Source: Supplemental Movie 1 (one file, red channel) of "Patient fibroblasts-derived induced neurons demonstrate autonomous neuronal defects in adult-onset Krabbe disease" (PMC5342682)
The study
The authors convert skin fibroblasts from healthy people and from two patients with adult-onset Krabbe disease (KD1 and KD2, each with two different GALC mutations) directly into induced neurons (iNeurons) by knocking down PTBP1. GALC is a lysosomal enzyme that breaks down galactosylceramide and psychosine. They compare organelles and neurites in patient and control cells.

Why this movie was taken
It belongs to live imaging of iNeurons transfected with Mito-GFP (mitochondria) and incubated with LysoTracker-Red (lysosomes; 250 nM, 30 min). This file has a single panel showing only a red channel, labelled W=594, which we take to be LysoTracker-Red; no green signal is shown. The set covers a control, KD1 and KD2, but nothing in the frames says which cell this is, so the genotype is unsure. Wide-field DeltaVision microscope; one frame about every 3 s for 3 min (61 frames, clock printed in h:min:s). Scale bar 15 µm.

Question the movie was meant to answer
How do the labelled organelles look, where are they in the cell, and how do they behave over three minutes?

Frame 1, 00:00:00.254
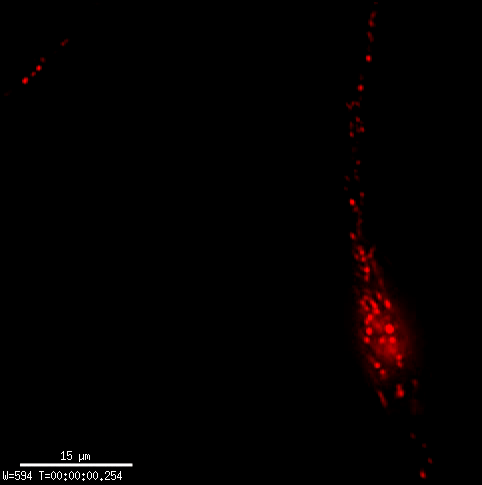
This iNeuron keeps its acidic degradative compartments mostly in and around the cell body, with a sparser supply strung along its processes. LysoTracker is a weak base that is trapped by protonation, so each punctum reports a lumen kept acidic, normally by the V-ATPase. It marks late endosomes as well as lysosomes, and says nothing directly about GALC activity or stored psychosine. In neurons generally, dynein carries these organelles toward the soma and kinesins carry them outward, with maturing endosomes and autophagosomes gaining acidity and hydrolases on the way. The recording can test which organelles travel, which stay put, and whether they remain acidic.

At the start, the spindle-shaped soma, roughly 20 µm long, holds dozens of puncta, most well under 1 µm and a few near 1 µm or larger. The larger ones could be fused or storage-laden lysosomes, or tight clusters; with genotype unknown they cannot be read as disease. The haze among them is probably out-of-focus organelles in the thick soma. Puncta crowd the base of the long neurite, then continue singly along it, and a few mark a process at the opposite pole. A separate row far from the soma lies in another neurite, whose parent cell is not visible. One frame cannot show motion.

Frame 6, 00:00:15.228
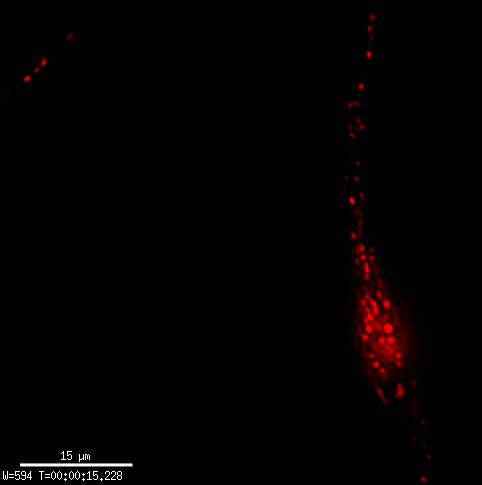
The iNeuron holds most of its acidic organelles nearly in place over these 15 s, while a few shift along its processes. In the soma the large puncta keep their spacing and move together by only about 0.2 µm, which fits slight drift of the cell or stage. Such fixed positions suggest confinement by crowding or tethering. Smaller puncta rearrange locally at the base of the long neurite.

In the separate neurite, several puncta advance the same way along its axis, by about 0.4 to 1 µm. One catches up with a dimmer neighbour until the two can no longer be resolved, which shows close approach, not fusion. At under 0.1 µm/s, this is slower than typical motor-driven runs in other neurons; brief or opposed motor pulls could explain it, as could the neurite shaft itself moving. Without its soma, transport direction is unknown. In the process at the opposite pole, an extra punctum becomes visible, having arrived or come into focus. Retained LysoTracker gives no sign of widespread lumen deacidification.

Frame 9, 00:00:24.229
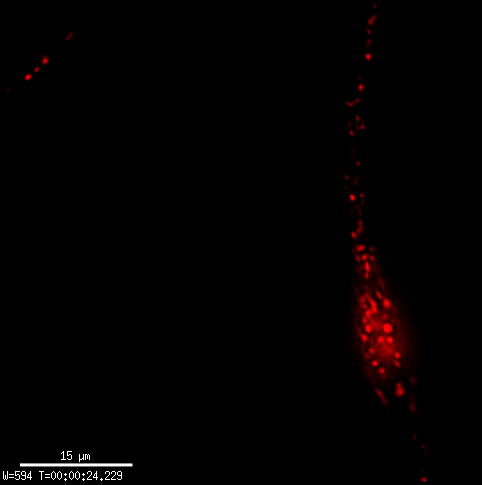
One acidic organelle now makes a sustained run toward the cell body in the process at the opposite pole. It moves about 2.5 µm in 9 s, advancing between successive frames, and reaches the soma's edge as a dim, smeared signal. Its speed of roughly 0.3 µm/s fits slow motor-driven transport better than free diffusion. Dynein is the likely motor if this process has axon-like microtubules, but a dendrite's mixed polarity would also allow kinesin.

The long neurite carries its organelles both ways. A bright proximal punctum shifts about 0.4 µm away from the soma, while a distal one shifts about 0.3 µm toward it. These opposed movements cannot come from stage drift and probably reflect separate, brief motor pulls.

In the separate neurite, some puncta creep forward while neighbours hardly move, which weakens uniform sliding of the shaft as the explanation. The large somatic organelles keep their arrangement and their LysoTracker, so they remain confined and acidic.

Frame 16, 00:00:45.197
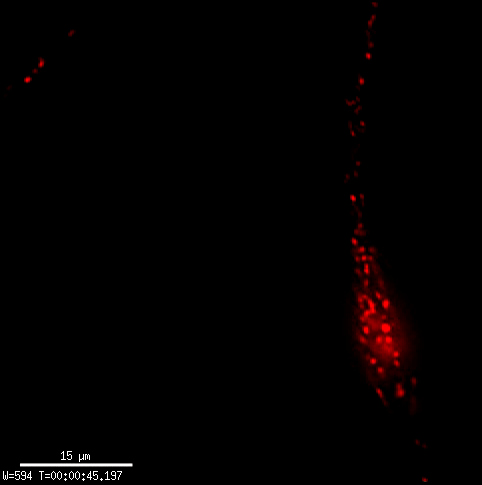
The iNeuron feeds acidic organelles slowly toward its soma at the base of the long neurite, while others move outward. A bright punctum there creeps about 0.9 µm somaward in 21 s. Slightly nearer the soma, another separates from an elongated cluster and moves a similar distance the same way, so that "structure" was at least partly several neighbouring organelles.

Farther along the same neurite, a punctum shifts about 0.8 µm away from the soma, while others between them stay put. This mixture argues against whole-neurite sliding. At about 0.04 µm/s, progress is far slower than the earlier run; opposing motors, crowding or transient tethers could all hold it back.

In the separate neurite, the shared advance ends in a reversal. The rearmost bright organelle pushes about 1 µm farther in 9 s, meets its dim neighbour until the two are one spot, then backs about 1.4 µm, leaving the neighbour distinct again. The other bright organelle turns back too, by about 0.7 µm, but the farthest ends farther on, so the shaft did not simply slide; opposing motors probably swapped dominance. The organelle that reached the soma's edge cannot be followed with confidence. The large somatic organelles shift together only slightly and keep their LysoTracker.

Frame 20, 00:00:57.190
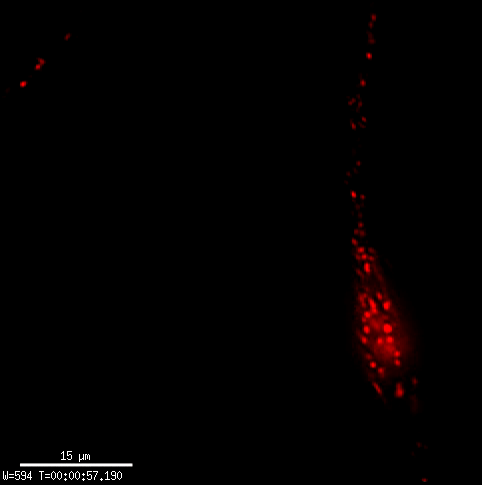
The iNeuron keeps its acidic organelles in stop-and-go motion, and some that met separate again. In the separate neurite, a bright organelle and its dimmer neighbour converge into one unresolved spot, then reappear as two. This fits passing or brief contact better than complete fusion, though a transient "kiss-and-run" is possible. The net movement now runs opposite to the opening advance: the organelle that had just turned back, now leading, slows and then moves about 0.8 µm farther that way, mostly in 6 s, while the farthest one makes most of its 0.7 µm step earlier. Such unsynchronised steps favour independent motor pulls over sliding of the shaft.

In the long neurite, a proximal organelle creeps about 0.5 µm away from the soma and another farther out moves about 0.9 µm the same way, while brighter distal ones barely shift. At the soma's neck, a punctum approaches a brighter cluster, falls back, then can no longer be resolved from it. Deeper in, a curved structure partly separates into puncta, so it was at least partly a cluster. The largest somatic organelles remain confined and retain LysoTracker.

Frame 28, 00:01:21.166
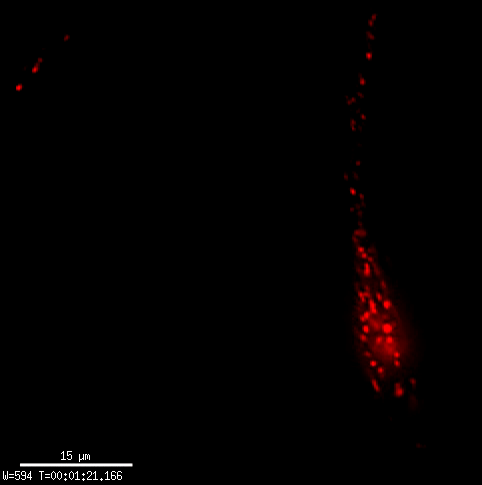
The iNeuron sends a second acidic organelle running toward its soma in the opposite process. It covers about 1.8 µm in 6 s, near 0.3 µm/s, much like the first run, and its signal is lost at the soma's edge by 1:09. A dim punctum deeper in the process just before may be the same one; if so, it first jumped nearly 3 µm in 3 s. Neighbours in that process hold still, so a motor pull is likelier than movement of the process. A bright punctum farthest from the soma disappears by 9 s, having left the field or focus.

Elsewhere, organelles alternate pauses and short steps. In the separate neurite, the leading organelle rests for about 15 s, then advances about 0.7 µm in the last 9 s. The bright and dim organelles that recently met stay distinct and end farther apart, about 1.5 µm instead of 0.9 µm, which further supports passing or brief contact over complete fusion.

In the long neurite, the bright proximal organelle creeps another 0.4 µm outward, while a dim neighbour shifts somaward and the bright distal one holds still. At the neck, several puncta crowd into one broad, unresolved patch. The large somatic organelles remain confined and retain LysoTracker.

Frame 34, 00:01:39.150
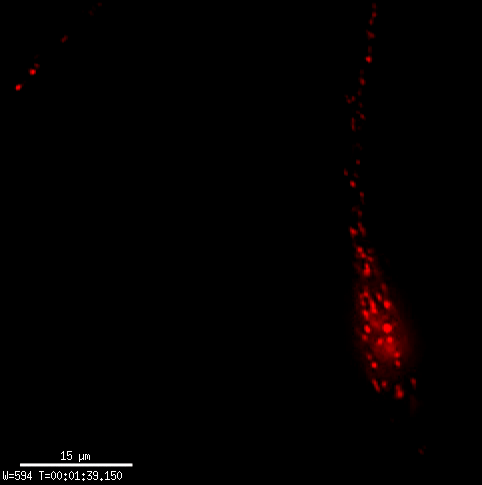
The iNeuron now also moves acidic organelles within its soma: one punctum near the opposite pole, confined to within about 0.3 µm since the recording began, breaks away and travels roughly 1.8 µm toward that pole in the last 9 s. Advancing in successive frames at about 0.2 µm/s while the large organelles hold still, it is probably pulled by a motor along a microtubule. Somatic confinement is therefore selective and can end abruptly, as expected if a tether lets go or a motor engages. Farther out in that process, a dim punctum shifts about 0.8 µm away from the soma.

In the long neurite, the bright proximal organelle creeps another 1 µm outward, while a punctum between it and the bright distal one stays put. The distal one moves about 1.1 µm somaward in 12 s, then backs about 0.6 µm outward in the last 6 s, which fits opposing motors on one cargo. The crowded patch at the neck resolves into a compact punctum and an elongated neighbour, so it was at least partly a cluster.

In the separate neurite, the leader moves little as those behind advance, the dim organelle again narrowing its gap with the bright one. Faint puncta also appear at the field edge. The large somatic organelles retain LysoTracker.

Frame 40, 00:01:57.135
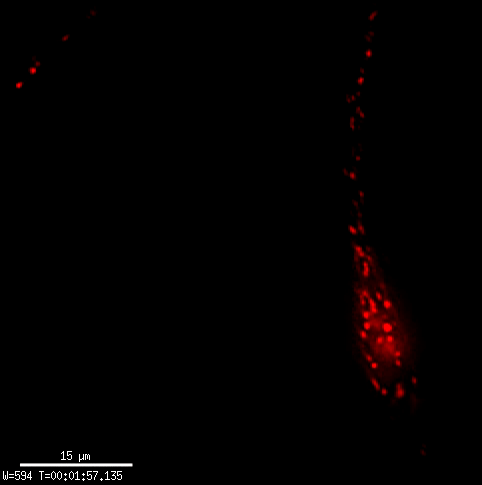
The iNeuron keeps carrying single acidic organelles past others that hold still, and one that had turned round continues. In the long neurite, the bright proximal organelle continues its slow outward creep, about 1.1 µm in 18 s, drawing nearly level with a dim punctum that barely moves. Such persistent progress at roughly 0.06 µm/s is probably a motor working against drag or opposing motors. The bright distal organelle, just turned back from its somaward step, stays nearly still at first and then moves about 0.8 µm outward, mainly in the last 6 s. Opposing motors fit this, though local bending of the neurite could contribute.

In the soma, the small punctum that ran toward the opposite pole goes about 1 µm farther, mostly in the last 6 s. Ahead of it a dim punctum becomes distinct and moves more than 1 µm outward into that process, so the two travel separately. The largest organelles stay confined and retain LysoTracker.

In the separate neurite, a faint organelle travels about 1.5 µm inward from the field edge, while the main puncta make little net progress. The bright spot briefly looks double, then compact again, suggesting close contact rather than proven fusion.

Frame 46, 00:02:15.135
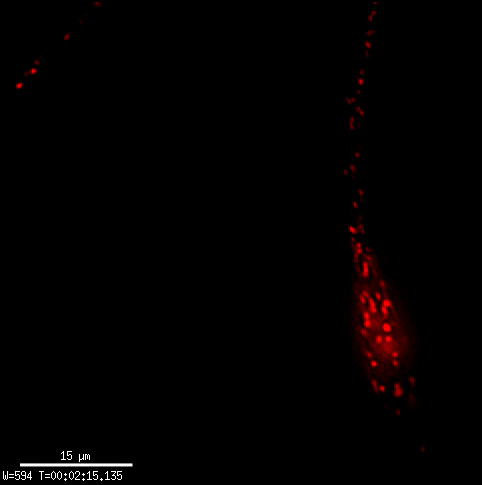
The iNeuron moves an acidic organelle between its confined somatic lysosomes. A small punctum becomes distinct beside the largest one after about 12 s, then shifts roughly 1 µm in 6 s until it can hardly be resolved from another large organelle nearer the neck. It could have been released from contact, budded off or come into focus. Its directed shift while the large organelles hold still suggests a motor pull, and the final contact is not proof of fusion.

Near the opposite pole, the earlier somatic runner goes another 0.9 µm outward, turns within about 9 s and comes back about 1.3 µm, while the dim punctum ahead of it keeps going outward by about 1.6 µm. These opposite movements cannot come from drift.

In the long neurite, the proximal organelle pauses for about 9 s, then moves roughly 1 µm outward, so its creep is not continuous. The distal organelle continues about 1.2 µm outward. Others between them stay put, which makes bending of the neurite a weaker explanation for its reversal.

In the separate neurite, a faint organelle runs about 2 µm toward the nearly still main group, mostly in the first 9 s, and another appears at the field edge. LysoTracker retention shows no widespread loss of acidity.

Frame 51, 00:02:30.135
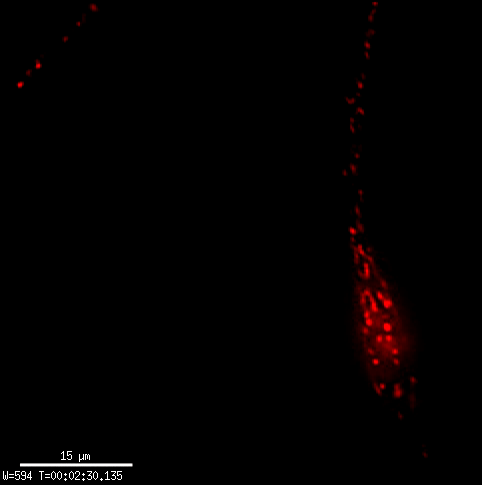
The iNeuron's acidic organelles keep reversing and pausing, now also in the separate neurite. There, the bright organelle backs about 1 µm away from the nearly still leader, mostly in the last 6 s, until it can hardly be resolved from the dim neighbour behind it. A fainter organelle enters from the field edge and moves about 0.7 µm the opposite way. Such converging movements argue against shaft sliding and fit opposing motors on separate cargoes.

In the long neurite, a punctum near the neck moves about 0.8 µm somaward, mostly in the first 9 s, while several farther out stay put. The bright distal organelle that had been moving outward halts, and the next bright one toward the soma shifts about 0.5 µm somaward. In the opposite process, two dim puncta move 0.5 to 0.9 µm outward, while the somatic runner that had turned back pauses near the pole.

In the soma, the small punctum that reached a large organelle is no longer distinct after 3 s, and signal now extends from that organelle's neckward side. It may have passed, docked or fused. The largest organelles stay confined and retain LysoTracker.

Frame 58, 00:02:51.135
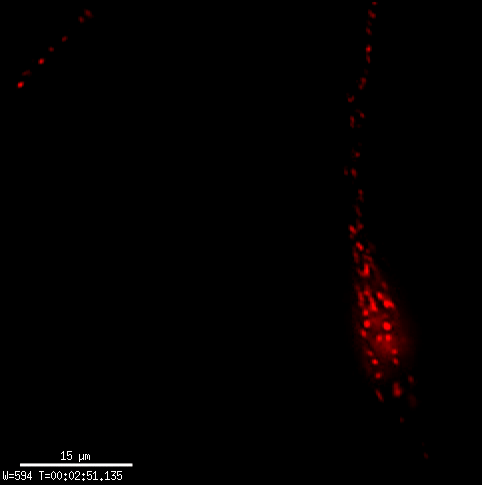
The iNeuron turns some of its acidic organelles back along the routes they came by. In the soma, the small punctum that ran to the opposite pole waits about 9 s, then travels roughly 1.4 µm back toward the cell's centre, fastest in the last 3 s at about 0.2 µm/s. An elongated neighbour shifts about 0.7 µm the other way, so these movements are not drift; probably opposing motors switch dominance.

In the separate neurite, the bright organelle steps about 0.8 µm toward the still leader, then backs away about 1.3 µm in the last 6 s. Its dim neighbour separates and moves away ahead of it, so their latest meeting also fits contact rather than complete fusion.

In the long neurite, the proximal organelle, after its long outward creep, drifts back about 0.5 µm somaward while neighbours beside it stay put, so its transport can reverse too. The bright distal organelle and its nearest neighbour slip about 0.5 µm somaward together in one 3-s step, so local neurite movement is possible there. A curved somatic structure breaks up further into puncta, again suggesting a cluster. The largest organelles stay confined and retain LysoTracker.

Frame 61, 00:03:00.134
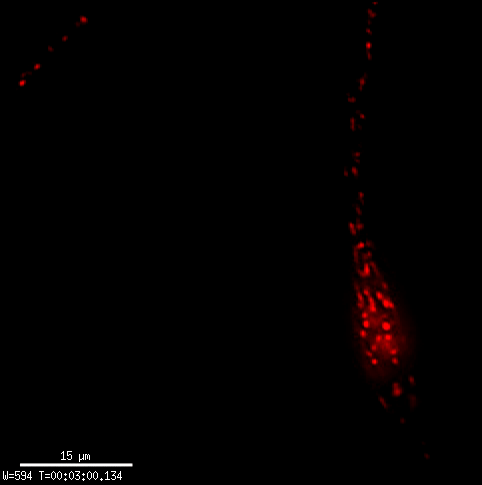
The iNeuron returns one acidic organelle rapidly toward the centre of its soma, among the fastest runs followed in this recording. The punctum that had turned back from the opposite pole covers about 3.7 µm in 9 s (0.4 µm/s), apparently passing back through the place it first left. It briefly cannot be resolved from a stationary lysosome; then a similar punctum emerges beyond, while that lysosome stays in place. Most simply it passed or made brief contact rather than fusing completely, although identity across that contact is inferred. A motor on a microtubule is the likely driver, since an elongated neighbour shifts about 1 µm the other way.

In the separate neurite, the bright organelle reverses again, moving about 0.9 µm toward the leader, while middle puncta hold still. Two near the field edge close into one bright spot with a dim partner. In the long neurite, the bright distal organelle and its neighbour shift about 0.5 µm outward together, so local bending remains possible.

Over three minutes, the largest somatic organelles stayed confined and retained LysoTracker, while smaller ones stopped, started and reversed. Without genotype, this cannot be assigned to disease.

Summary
This iNeuron maintains a crowded somatic pool of acidic late endosomes and lysosomes, with sparse organelles moving both ways in its processes. LysoTracker is trapped by low pH; total signal fell only about 15%, consistent with mild bleaching, so most lumens probably stayed acidic. Over three minutes the largest somatic organelles shifted by at most about 0.7 µm, much of it together, probably confined by crowding or tethers. Smaller ones moved singly, probably on microtubules. In the opposite process, two ran toward the soma's edge, about 2.5 µm (0:15–0:24) and 1.8 µm (1:00–1:06), both near 0.3 µm/s. In the long neurite, one proximal organelle crept about 4.5 µm outward between 0:00 and 2:15, with pauses, then slipped about 0.5 µm back; a distal one reversed repeatedly. In the soma, a punctum that had been still for 90 s left for the opposite pole (from 1:30), turned back near 2:06, paused, then returned at up to about 0.4 µm/s (2:51–3:00). In the separate neurite, organelles advanced, reversed from about 0:33, met and separated. Neighbours moving oppositely or holding still favour opposing motors over wholesale sliding, though local neurite bending remains possible.

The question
The movie answers this partly. It shows appearance and location clearly: at 0:00 and 3:00, dozens of mostly submicrometre puncta, a few near 1 µm, concentrate in the soma and neck and continue singly along the processes. A companion two-channel recording of this same cell shows these rows lying within Mito-GFP-bearing processes. Behaviour is reasonably clear: large organelles stay confined, while smaller ones pause, step both ways and occasionally run (0:24, 1:06, 1:39, 2:51–3:00). Fusion, true size and the identity of organelles in dense clusters remain unresolved in a single wide-field plane. Transport direction is undefined in the separate neurite. With no stated genotype, comparison cell or mitochondrial signal in this file, it cannot show whether Krabbe mutations alter these organelles.

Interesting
1. Large somatic organelles stay put while smaller ones move among them (2:15, 3:00), and one small resident left abruptly after 90 s of stillness. Size alone may not explain this: in other cells, enlarging lysosomes slowed their diffusion but not their active transport (PMC3908945), while ER tethers reduce endolysosome motility (PMC8316374). I am confident of the contrast, not the cause. Test: track mobility against size in many cells, with electron microscopy and tether depletion.

2. Organelles repeatedly meet and separate (0:36–0:45, 0:57, 2:51). This could be passing or kiss-and-run exchange of contents; I am confident of separation, unsure of exchange. Test: load two dextrans sequentially and look for mixing with super-resolution imaging.

3. The proximal organelle creeps outward at about 0.03 µm/s on average, far slower than the soma's 0.4 µm/s run, then slips back. Its kinesin may be opposed by dynein, which ARL8 can also recruit to lysosomes (PMC9452499), or by drag; local shaft movement may contribute. I am moderately sure it moves relative to its neighbours. Test: co-image microtubules and membrane, then inhibit dynein or deplete Arl8/kinesin-1.

